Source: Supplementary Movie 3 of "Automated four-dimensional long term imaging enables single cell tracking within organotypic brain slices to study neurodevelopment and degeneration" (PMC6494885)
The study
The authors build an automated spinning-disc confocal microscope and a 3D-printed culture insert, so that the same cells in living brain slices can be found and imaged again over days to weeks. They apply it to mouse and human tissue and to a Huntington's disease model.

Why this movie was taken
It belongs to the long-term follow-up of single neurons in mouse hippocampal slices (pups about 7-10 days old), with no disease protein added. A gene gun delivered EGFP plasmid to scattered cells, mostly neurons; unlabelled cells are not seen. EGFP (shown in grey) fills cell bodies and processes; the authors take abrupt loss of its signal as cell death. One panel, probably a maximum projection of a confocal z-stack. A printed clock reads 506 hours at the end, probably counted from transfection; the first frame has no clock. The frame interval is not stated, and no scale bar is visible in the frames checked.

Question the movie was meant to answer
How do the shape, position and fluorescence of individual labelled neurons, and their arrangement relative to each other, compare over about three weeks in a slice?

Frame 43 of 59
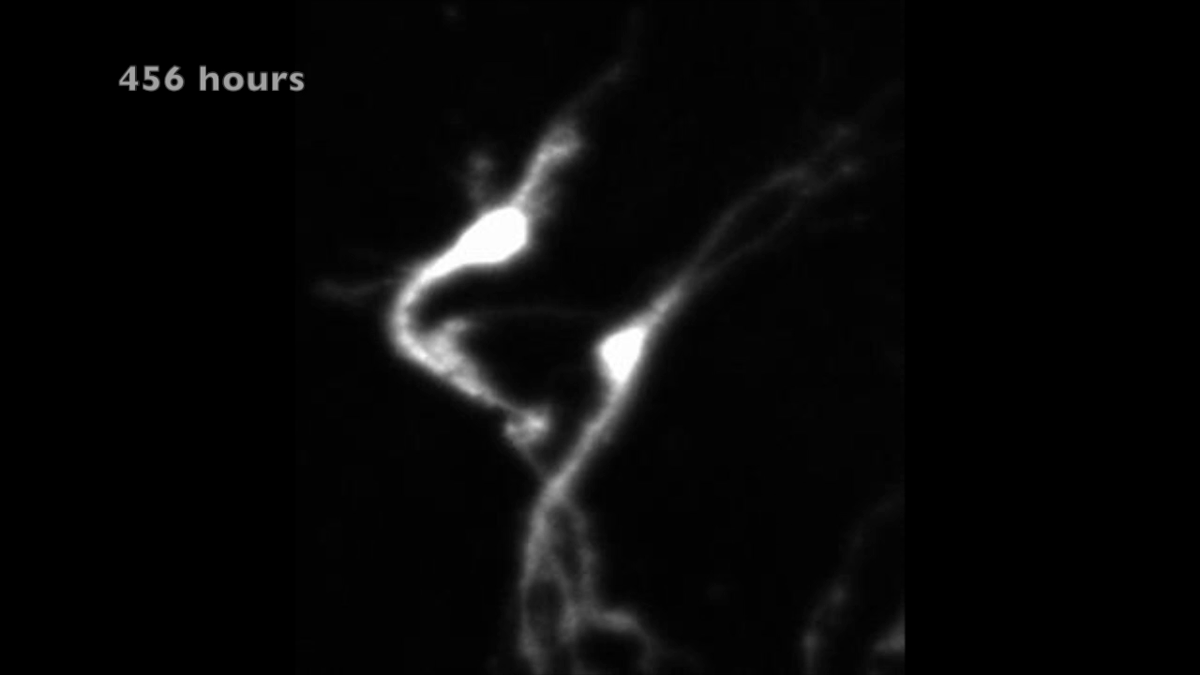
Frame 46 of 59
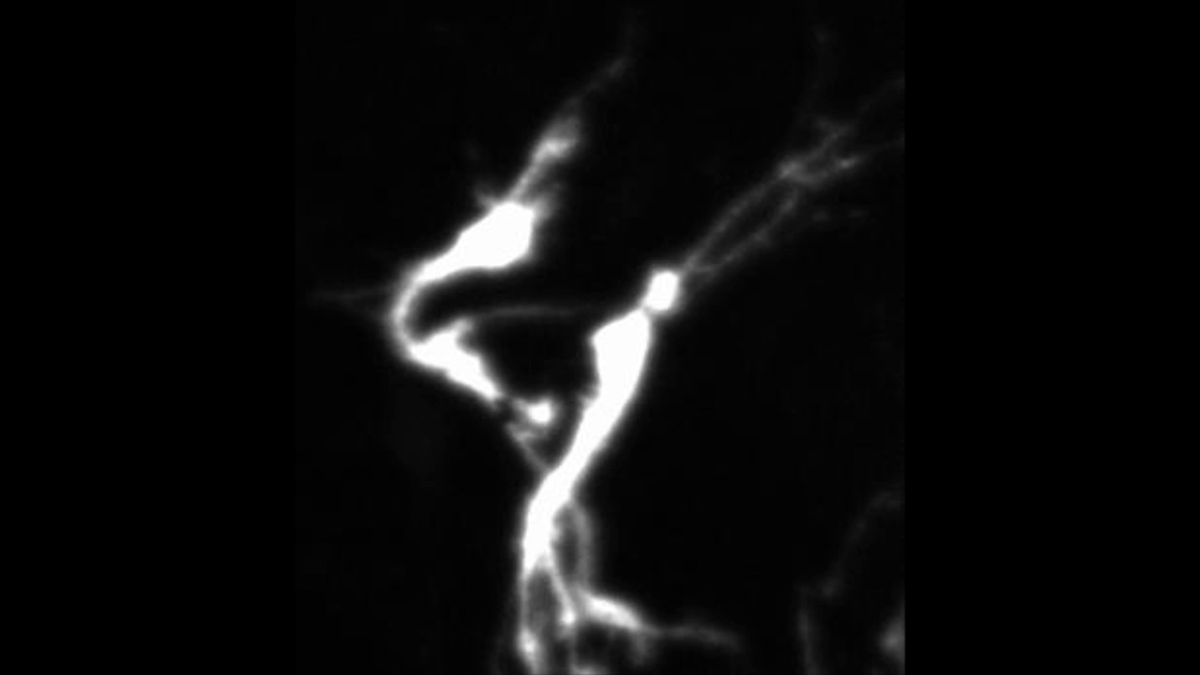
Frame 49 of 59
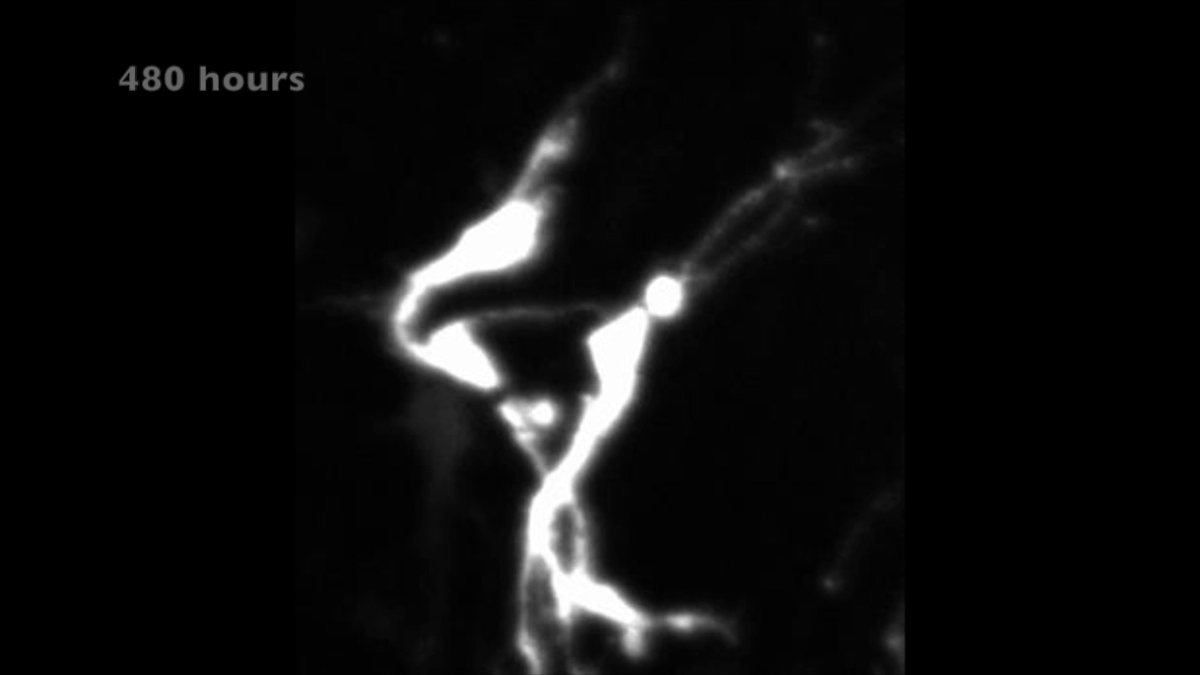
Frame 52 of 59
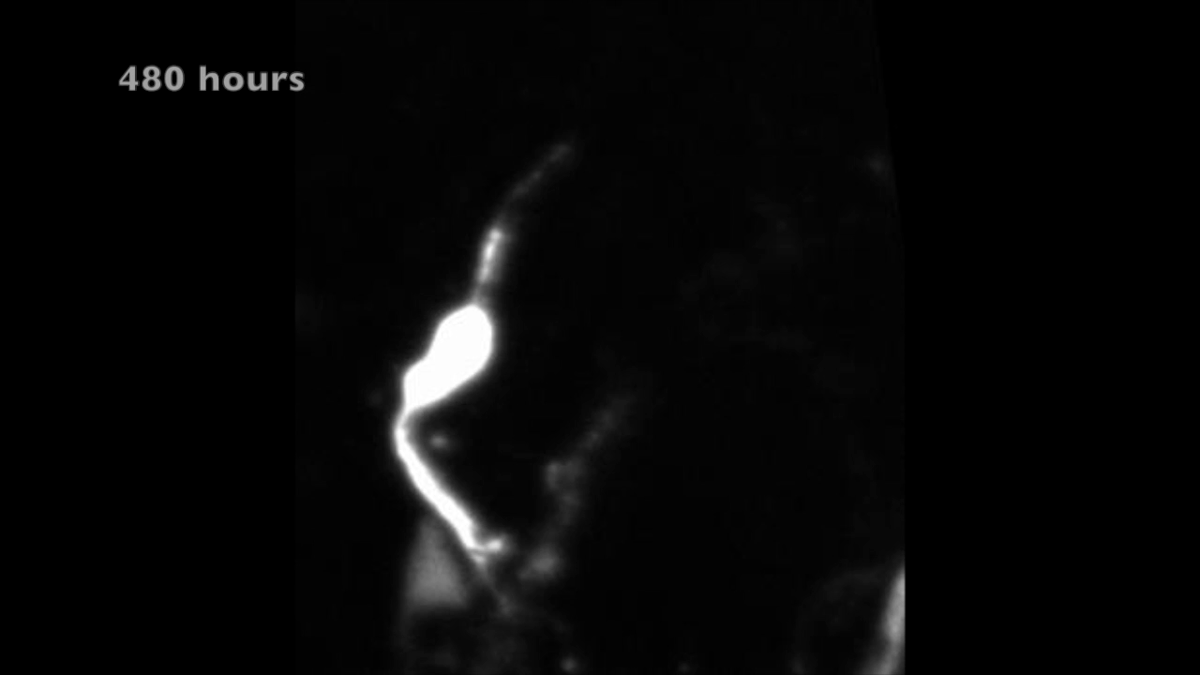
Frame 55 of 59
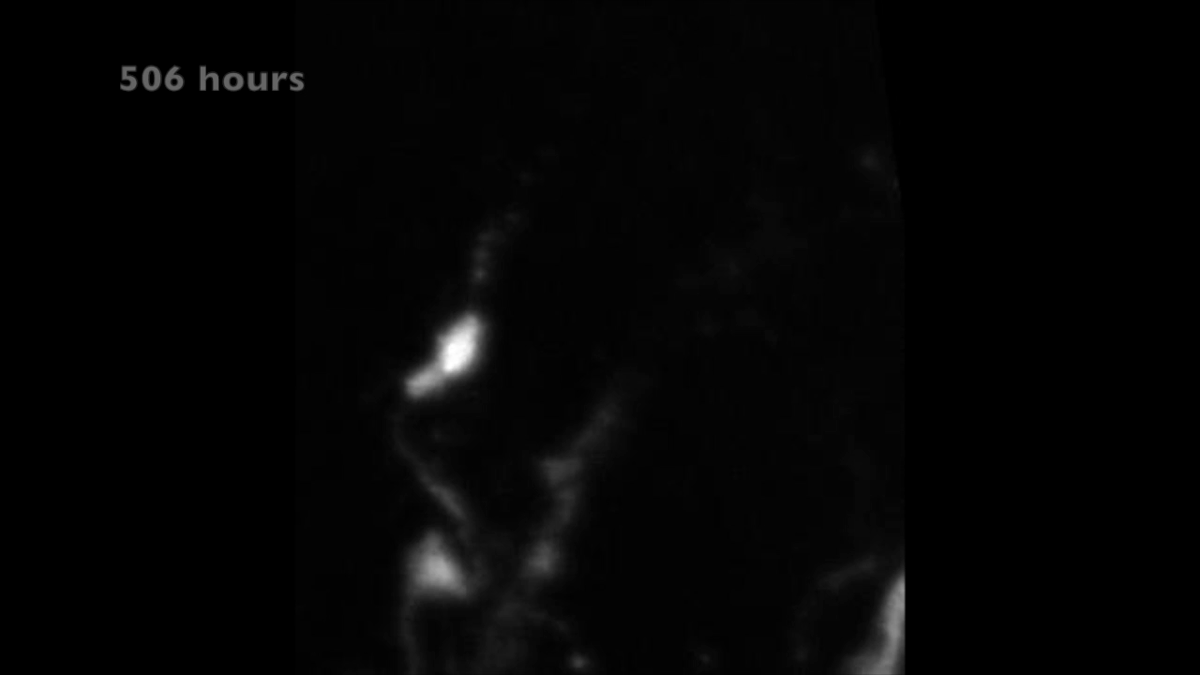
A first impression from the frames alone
A sphere forms beyond a constriction one or two imaging steps before the cell loses its EGFP. Seen: at frame 43 the dendrite beyond the soma is only slightly thickened. At frame 46 a bright swelling sits beyond a narrow neck; by frame 49 it is larger and nearly spherical, and the branches past it look patchier. At frame 52 the soma, sphere and branches are almost gone. Established: neurons under osmotic or cytoskeletal stress form rounded dendritic swellings, which may recover or precede injury. Inference: this could be a terminal bleb that warns of death before the signal loss the authors score. The sphere lies near the site of the cell's earlier upper lobe, so a second cell body or an old dilation is a real alternative.

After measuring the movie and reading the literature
Dying neuron rounds up a dendrite swelling first
In a cultured mouse brain slice, one labelled neuron brightened and formed a ball-shaped swelling at the base of a dendrite in the last two pictures before it faded to fragments, but a similar ball on another cell in the same slice lasted many pictures and that cell stayed bright.

What cannot be tested comes first. There is no death dye, nuclear label or z-stack, and no blind count across many neurons, so death, the identity of the sphere and its cause are inferred. The one available comparison speaks against a general warning sign: of two cells with a clear necked sphere, one was lost and one stayed bright.

What is seen is one event in one neuron (neuron 3 in the paper). The movie is 20 images, each held for about three frames, so the sequence is four consecutive images, probably a day apart. In the first, the dendrite next to the soma tapers. In the next two it carries a bright rounded body beyond a narrow neck, the second larger and rounder (776 then 816 px; eccentricity 0.79 then 0.54). The branches beyond become patchier (0.116, 0.158, 0.205). In the fourth, the field jumps and the cell is a dim patchy strand: with the jump included, about 6% of the local signal remains. My first figure, a fall to 17 grey levels, missed this strand.

A faint bulge is present at the spot in images 13-15, and the whole cell brightens at least two-fold when the sphere appears, while the right-edge cell and background change little. The sphere belongs to a broad change in a failing cell. The neck lies where a thin process meets the dendrite; whether this matters is untested.

Movie 2 shows the same slice, with this cluster rotated 180 degrees, so there is no independent repeat. Another neuron there keeps a sphere and neck across many time points, measured at 8-13; it subsides and the cell is bright at the end. Of three cells judged lost or strongly faded late, only neuron 3 had a clear sphere; a fourth is ambiguous. These few unblinded cells from one slice give no rate.

Dendritic blebbing in a failing neuron is the best reading, about 72%. A second cell body is the main rival: the sphere is near soma size and saturated, but the early upper lobe had merged into the soma before it arose. A depth shift could explain part of the loss.

The paper largely has this. Figure 4c shows the same image at 432 hours with marks for blebbing on this cell's distal dendrites, and the text describes clumped EGFP and fragmentation by 456 hours. Long-lasting or transient beading and recovery from blebbing are known. What remains is the position and timing of one sphere in one cell.

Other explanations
Second cell body or adherent cell (~15%). For: near soma size; neuron 3 is bilobed in images 1-8 with a dark gap at image 1. Against: the upper lobe merges with the lower by images 8-11 and in images 12-15 the sphere site is a tapering dendrite. A nucleus cannot be tested because the sphere is saturated. The same doubt applies to the Movie 2 sphere.
Constriction by the crossing process (~8%). For: the neck lies at the contact. Against: the contact existed from image 1 without a sphere. It may set the neck position without being the cause.
Display or saturation artefact (~3%). Clipping exaggerates roundness and hides the neck, but the brightening is selective and the shape recurs in two images and in the Movie 2 rendering.
Loss by depth shift (separate question, ~15%). For: the field jumps ~118 px, a newly visible cell brightens, and a dim strand of neuron 3 persists in images 18-20. Against: neuron 1 stays saturated at image 18, the strand is patchy and fades further, and the cell does not return. Movie 2 still shows neuron 3 dimly at time point 18, probably because that rendering blends time points (lost cells fade through flat grey; inference).

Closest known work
Nearest: PMC6494885 (source, opened): same cell and image, blebbing then loss. Left as new: only the position, neck and day-scale timing of one proximal sphere, and one counterexample in Movie 2.
PMC8421388 (GEDI, opened at passages): dying neurons fragment in EGFP and debris then disappears, sometimes after days; the death signal can precede morphology. Differs: dissociated neurons in the passages read, no necked sphere.
PMC12502544 (opened at passages): excitotoxic beading in young mouse brain, transient or long-lasting, called a precursor to injury. Differs: many beads over minutes; proximal apical trunk spared.
PMC10329692 (opened at passages): neuronal cell lines recover from blebbing. Differs: cell lines, ethanol.
PMC6026021 (opened; swelling/bleb/bead gave no match): node number tracks health of dying motor neurons (abstract).
PMC3758302 (abstract only): swelling and blebbing are distinct processes.

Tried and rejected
My own fixed-box loss measure (255 to 17): rejected, it missed the shifted remnant; replaced. Global display rescale: not supported by the right-edge cell and background. Sphere merely moved by the field shift: no saturated body at the shifted site (maximum 51). Printed clock as time base: disagrees with Fig. 4c. Movie 2 as an independent replicate: same cells. Middle cell as a second case of neck plus round lobe in images 16-17: suggestive, but it overlaps neuron 1 and its fate is unclear. Nucleus inside the sphere: untestable, saturated.

